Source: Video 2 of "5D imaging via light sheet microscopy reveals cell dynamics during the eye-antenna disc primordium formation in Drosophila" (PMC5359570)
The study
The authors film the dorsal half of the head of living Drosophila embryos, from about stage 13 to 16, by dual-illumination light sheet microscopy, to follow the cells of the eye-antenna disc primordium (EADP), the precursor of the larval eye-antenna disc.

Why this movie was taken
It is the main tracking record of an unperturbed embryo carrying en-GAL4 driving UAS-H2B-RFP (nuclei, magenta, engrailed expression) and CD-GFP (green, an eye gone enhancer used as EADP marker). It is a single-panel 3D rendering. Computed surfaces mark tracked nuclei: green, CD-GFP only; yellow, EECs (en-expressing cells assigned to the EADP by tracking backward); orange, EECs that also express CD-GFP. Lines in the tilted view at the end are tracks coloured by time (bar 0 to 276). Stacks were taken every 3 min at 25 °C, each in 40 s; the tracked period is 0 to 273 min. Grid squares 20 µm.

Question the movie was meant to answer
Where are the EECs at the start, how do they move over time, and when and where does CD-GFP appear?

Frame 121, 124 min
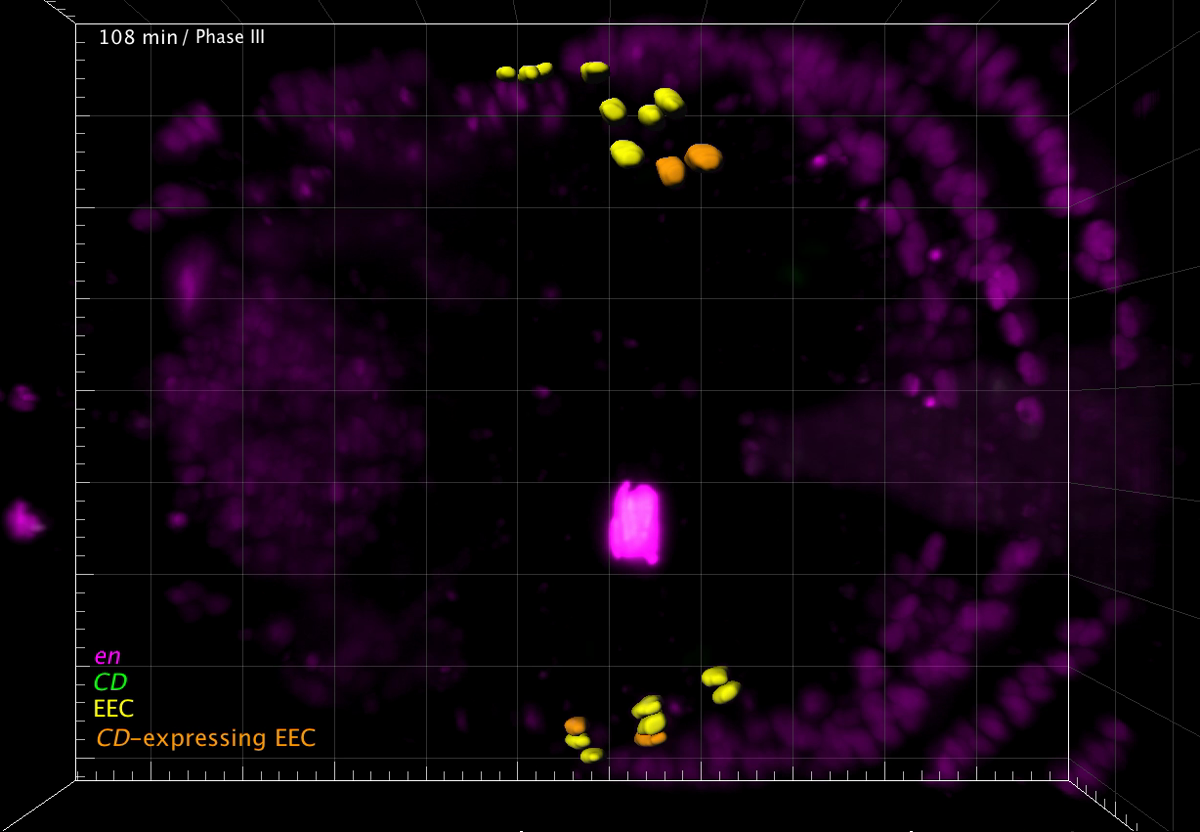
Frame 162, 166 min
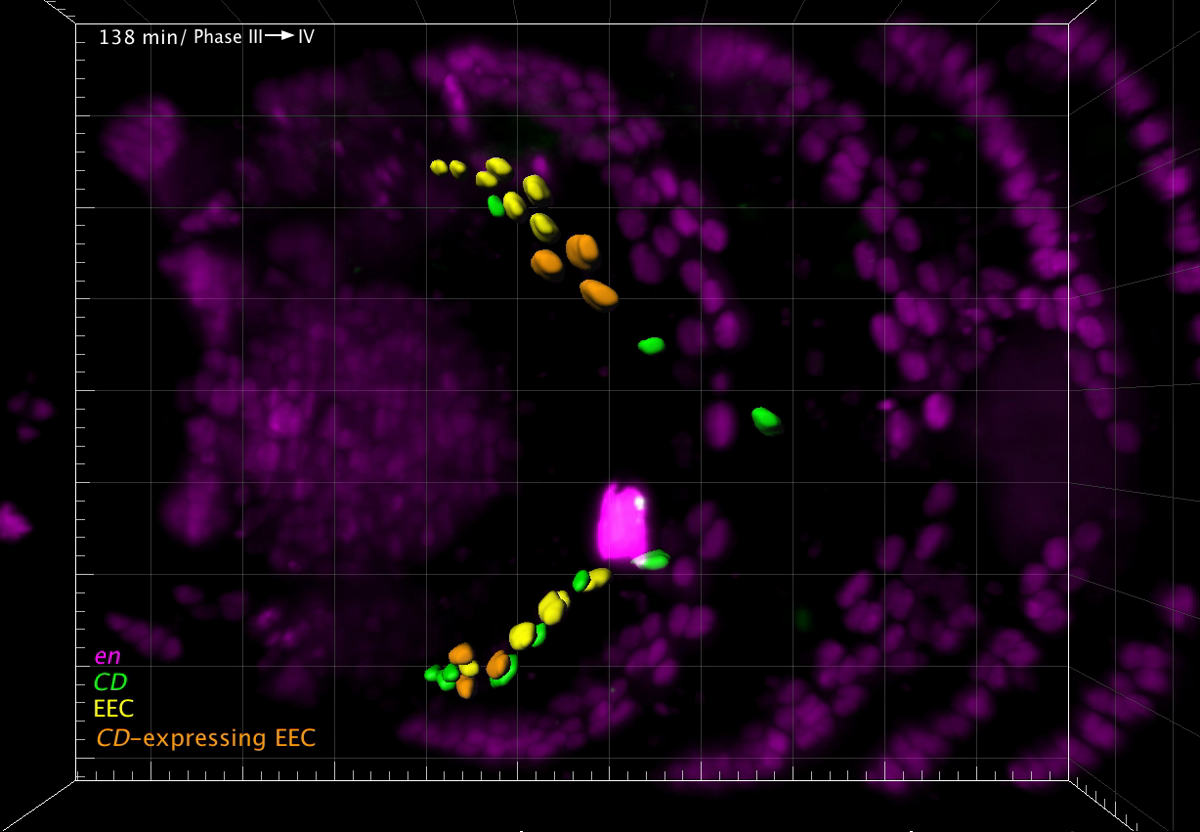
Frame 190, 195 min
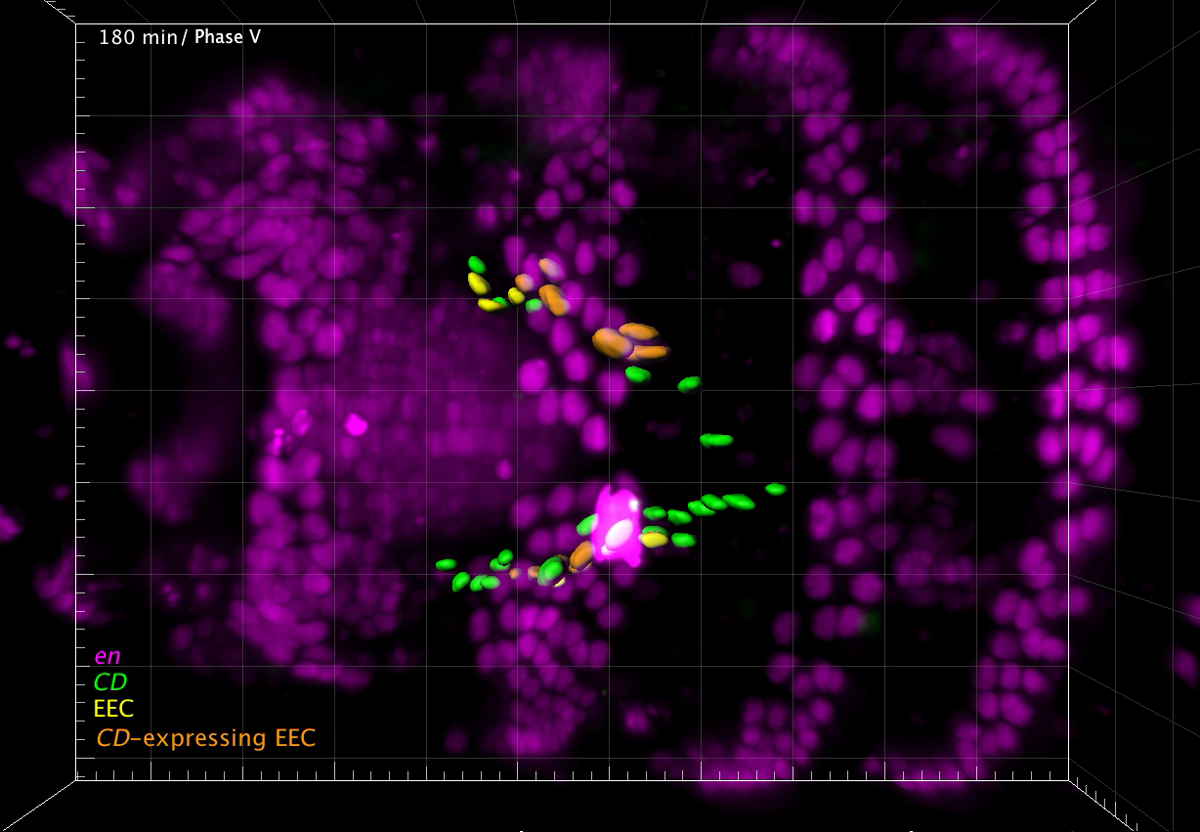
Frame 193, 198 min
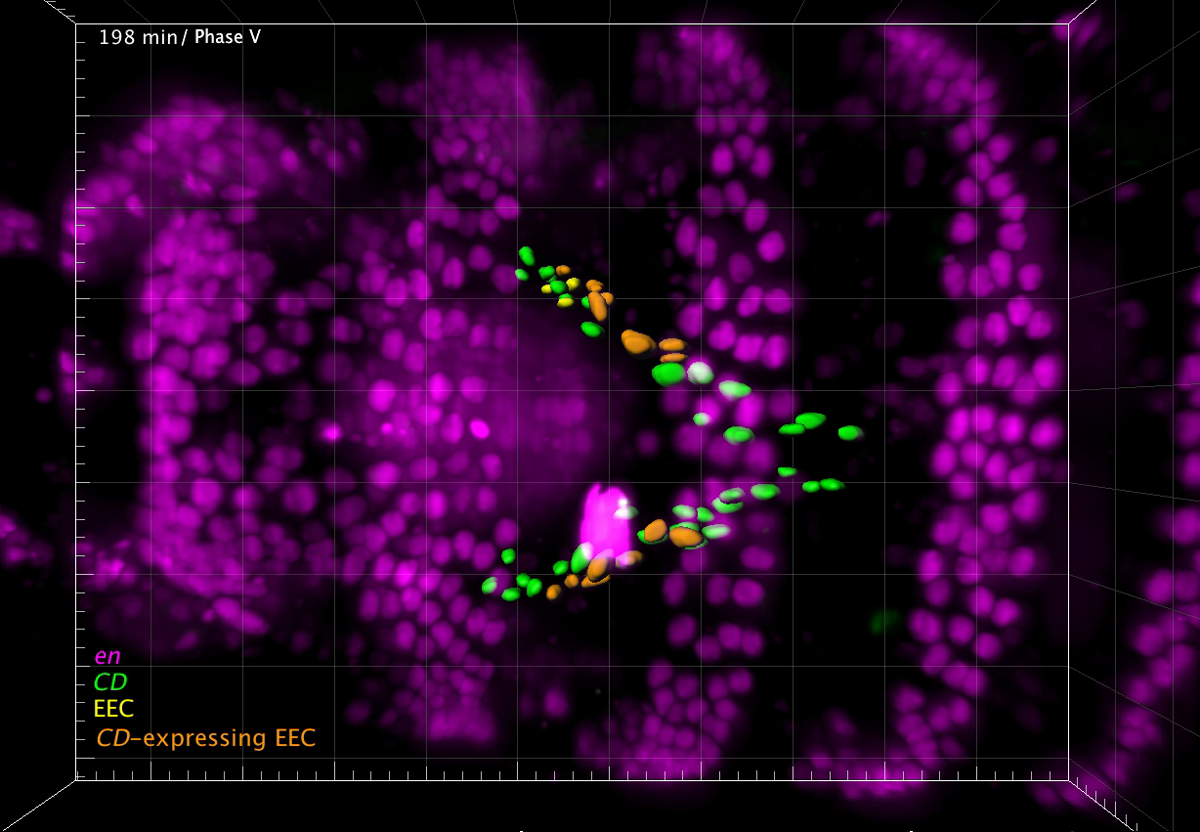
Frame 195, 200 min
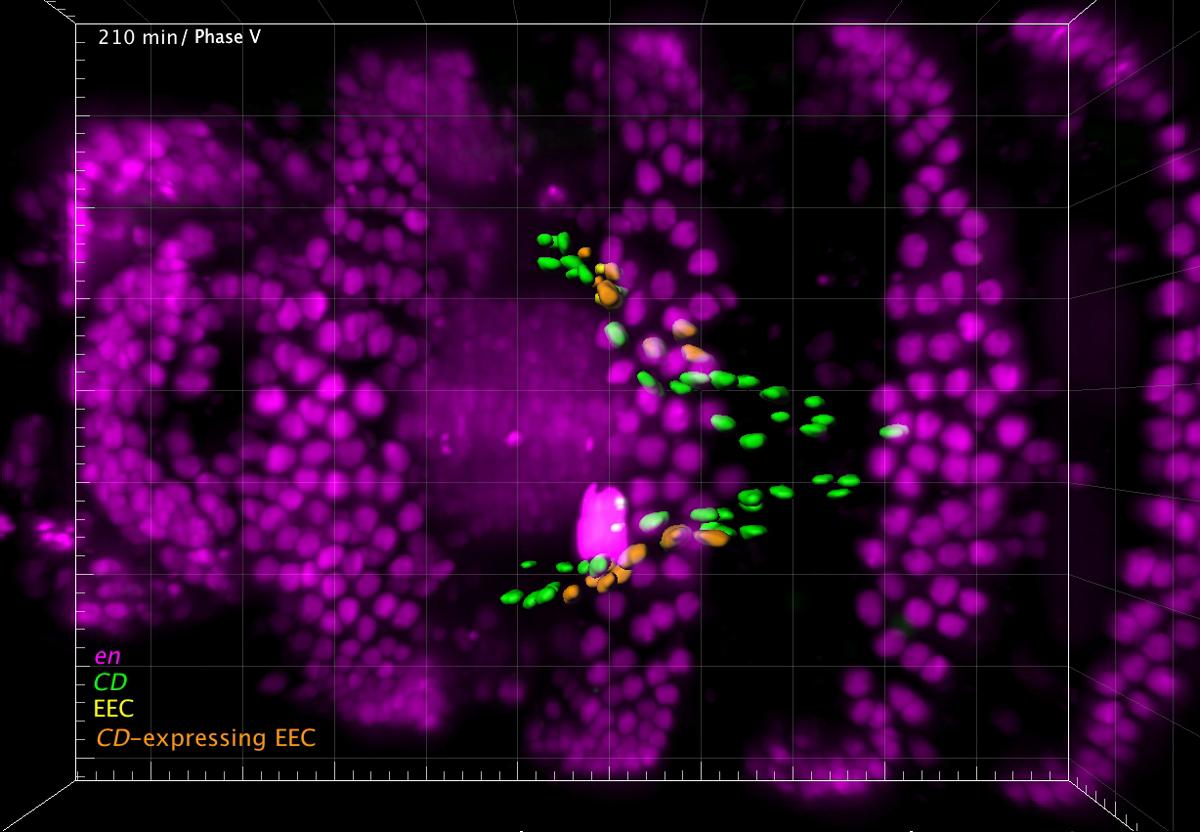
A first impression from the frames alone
EECs switch on CD-GFP in opposite spatial order on the two sides. The notes call conversion patchy, but the order looks polarised. In the ten-EEC group, the first CD-positive cells lie at the posterior, midline-facing end (clock 78-126 min), and the last unconverted EECs lie at the front (clock 156-210). In the opposite group, the first converted cells lie at the front and lateral end (clock 108-138), and the last unconverted ones lie toward the rear, near the large RFP body (clock 156-180). A mirror-symmetric patterning signal would give the same order on both sides. Possible explanations are cell-autonomous timing, neighbour relay from a randomly placed first cell, real left-right asymmetry, or detection bias, because depth, light-sheet shadowing and the bright RFP body differ between sides. The marked order is seen; a biological cause is inference.

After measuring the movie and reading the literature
Left and right marker-onset order differs, poorly supported
In one fly embryo, cells hand-marked as switching on an eye-primordium reporter start at the rear on the right side and become front-biased on the left, but the green signal is too faint to confirm the left order, stray light lies over the late-marked right front cells for part of the time, and a companion movie of the same embryo labels three of these cells differently.

The deciding test, depth-corrected GFP per cell in several embryos, cannot be run: only one embryo has marked engrailed-expressing cells (EECs), ten on the right and eight on the left, and no raw stacks are given. The first reader proposed that these cells turn on the eye gone reporter CD-GFP from the rear on the right and from the front on the left.

As coloured surfaces, the right half is clear. By 126-138 min the marked cells are the rearmost three of ten (P=0.008, chosen after looking), and the last unmarked ones lie in the front cluster. The left half is weaker. The first two of eight, at 102 min, are one front and one mid-file, as chance would give (P=0.43). A front bias grows to three of eight at 138 min (P 0.04-0.07). The last of the eight to convert is front-mid, after the rear one. So the sides differ, but opposite order holds only in a middle window.

The colours are manual calls. Movie 1 shows the same embryo without surfaces, and I registered it to this movie. At 102-150 min marked cells are no greener than unmarked ones. From 162 min the right rear EECs do brighten first, which supports the right half. On the left the first resolvable signal, at 174-192 min, lies on a mid-file non-EEC cell. Stray green light covers the right front at 126-138 min and no other end of either file (visible in Fig. S3c), so late onset there is partly hard to judge, though the haze is gone by 150 min while those cells stay unmarked. Movie 3, same embryo and clock, marks three fewer cells at 126 min. Against my reading, the movies agree from 132 min, the rendering may hide faint signal, and the flat pooled median in Fig. S5b would not show onset in a minority of cells.

Movie 4, another embryo, does not mark EECs; its first marked cells are lateral on both sides, at different times.

The paper shows these cells in Fig. 2 and counts them per side in Fig. S5a, but does not compare order by side. Five searches found no such report.

What is seen is a difference in marked order in one embryo. Its cause is untested. I judge near-threshold manual calls on few, asynchronous cells most likely (55%, inference), with real random onset on each side (22%) and optical bias (15%) next.

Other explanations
1. Real, cell-autonomous random onset on each side: about 22%. For: right rear cells confirmed in GFP; non-EEC CD+ cells scattered. Against: left order unsupported in GFP.
2. Optical bias as main cause: about 15%. For: green haze over right front EECs at 126-138 min could hide their onset; the bright body bleeds into green and left rear EECs pass it from about 144 min. Against: haze is absent at 102 and gone by 150 while right front cells stay yellow; left rear cells are clear of the body at 102-120; two light sheets of equal power. Depth not measured.
3. Neighbour relay from a random first cell: about 5%. For: right orange cells contiguous. Against: the first two left cells are separated by yellow ones.
4. Directed left-right asymmetry: about 3%. One embryo; not seen in Movie 4.

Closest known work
Nearest, opened: PMC5359570 (the source). Same cells and embryo; reports asynchronous onset, unequal left/right EEC numbers and layer-dependent timing. Left over as new: only the comparison of order along the file between sides, in one embryo. PMC9836018 (opened, one short passage returned): segmental origin of the disc; nothing on onset order in what I read. Abstracts or openings only: PMC13120686 (noisy transcription between nuclei of early Drosophila embryos; other stage), PMC9958012 and PMC13015903 (directed left-right asymmetry in the fly brain; other tissue). Five searches gave no report on eyg onset order by side.

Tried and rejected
GFP per EEC at 102-150 min in Movie 1: no contrast orange versus yellow. The measure does find right rear cells from 162 min, and the later V-shaped primordium is visible, so it works for bright cells; its floor for faint ones is unknown. Left yellow values of 18-23 at 168-174 min rejected as onset because they lie by the bright body, which bleeds green. Right yellow values of 6-13 at 126-138 min rejected as onset because haze covers that spot. Long freeze frames with captions: clock labels used, not frame numbers. Blocking by the bright body rejected for 102-120 min. Numbers of CD+ non-EEC cells from colour segmentation not used: the left green counts include caption pixels.

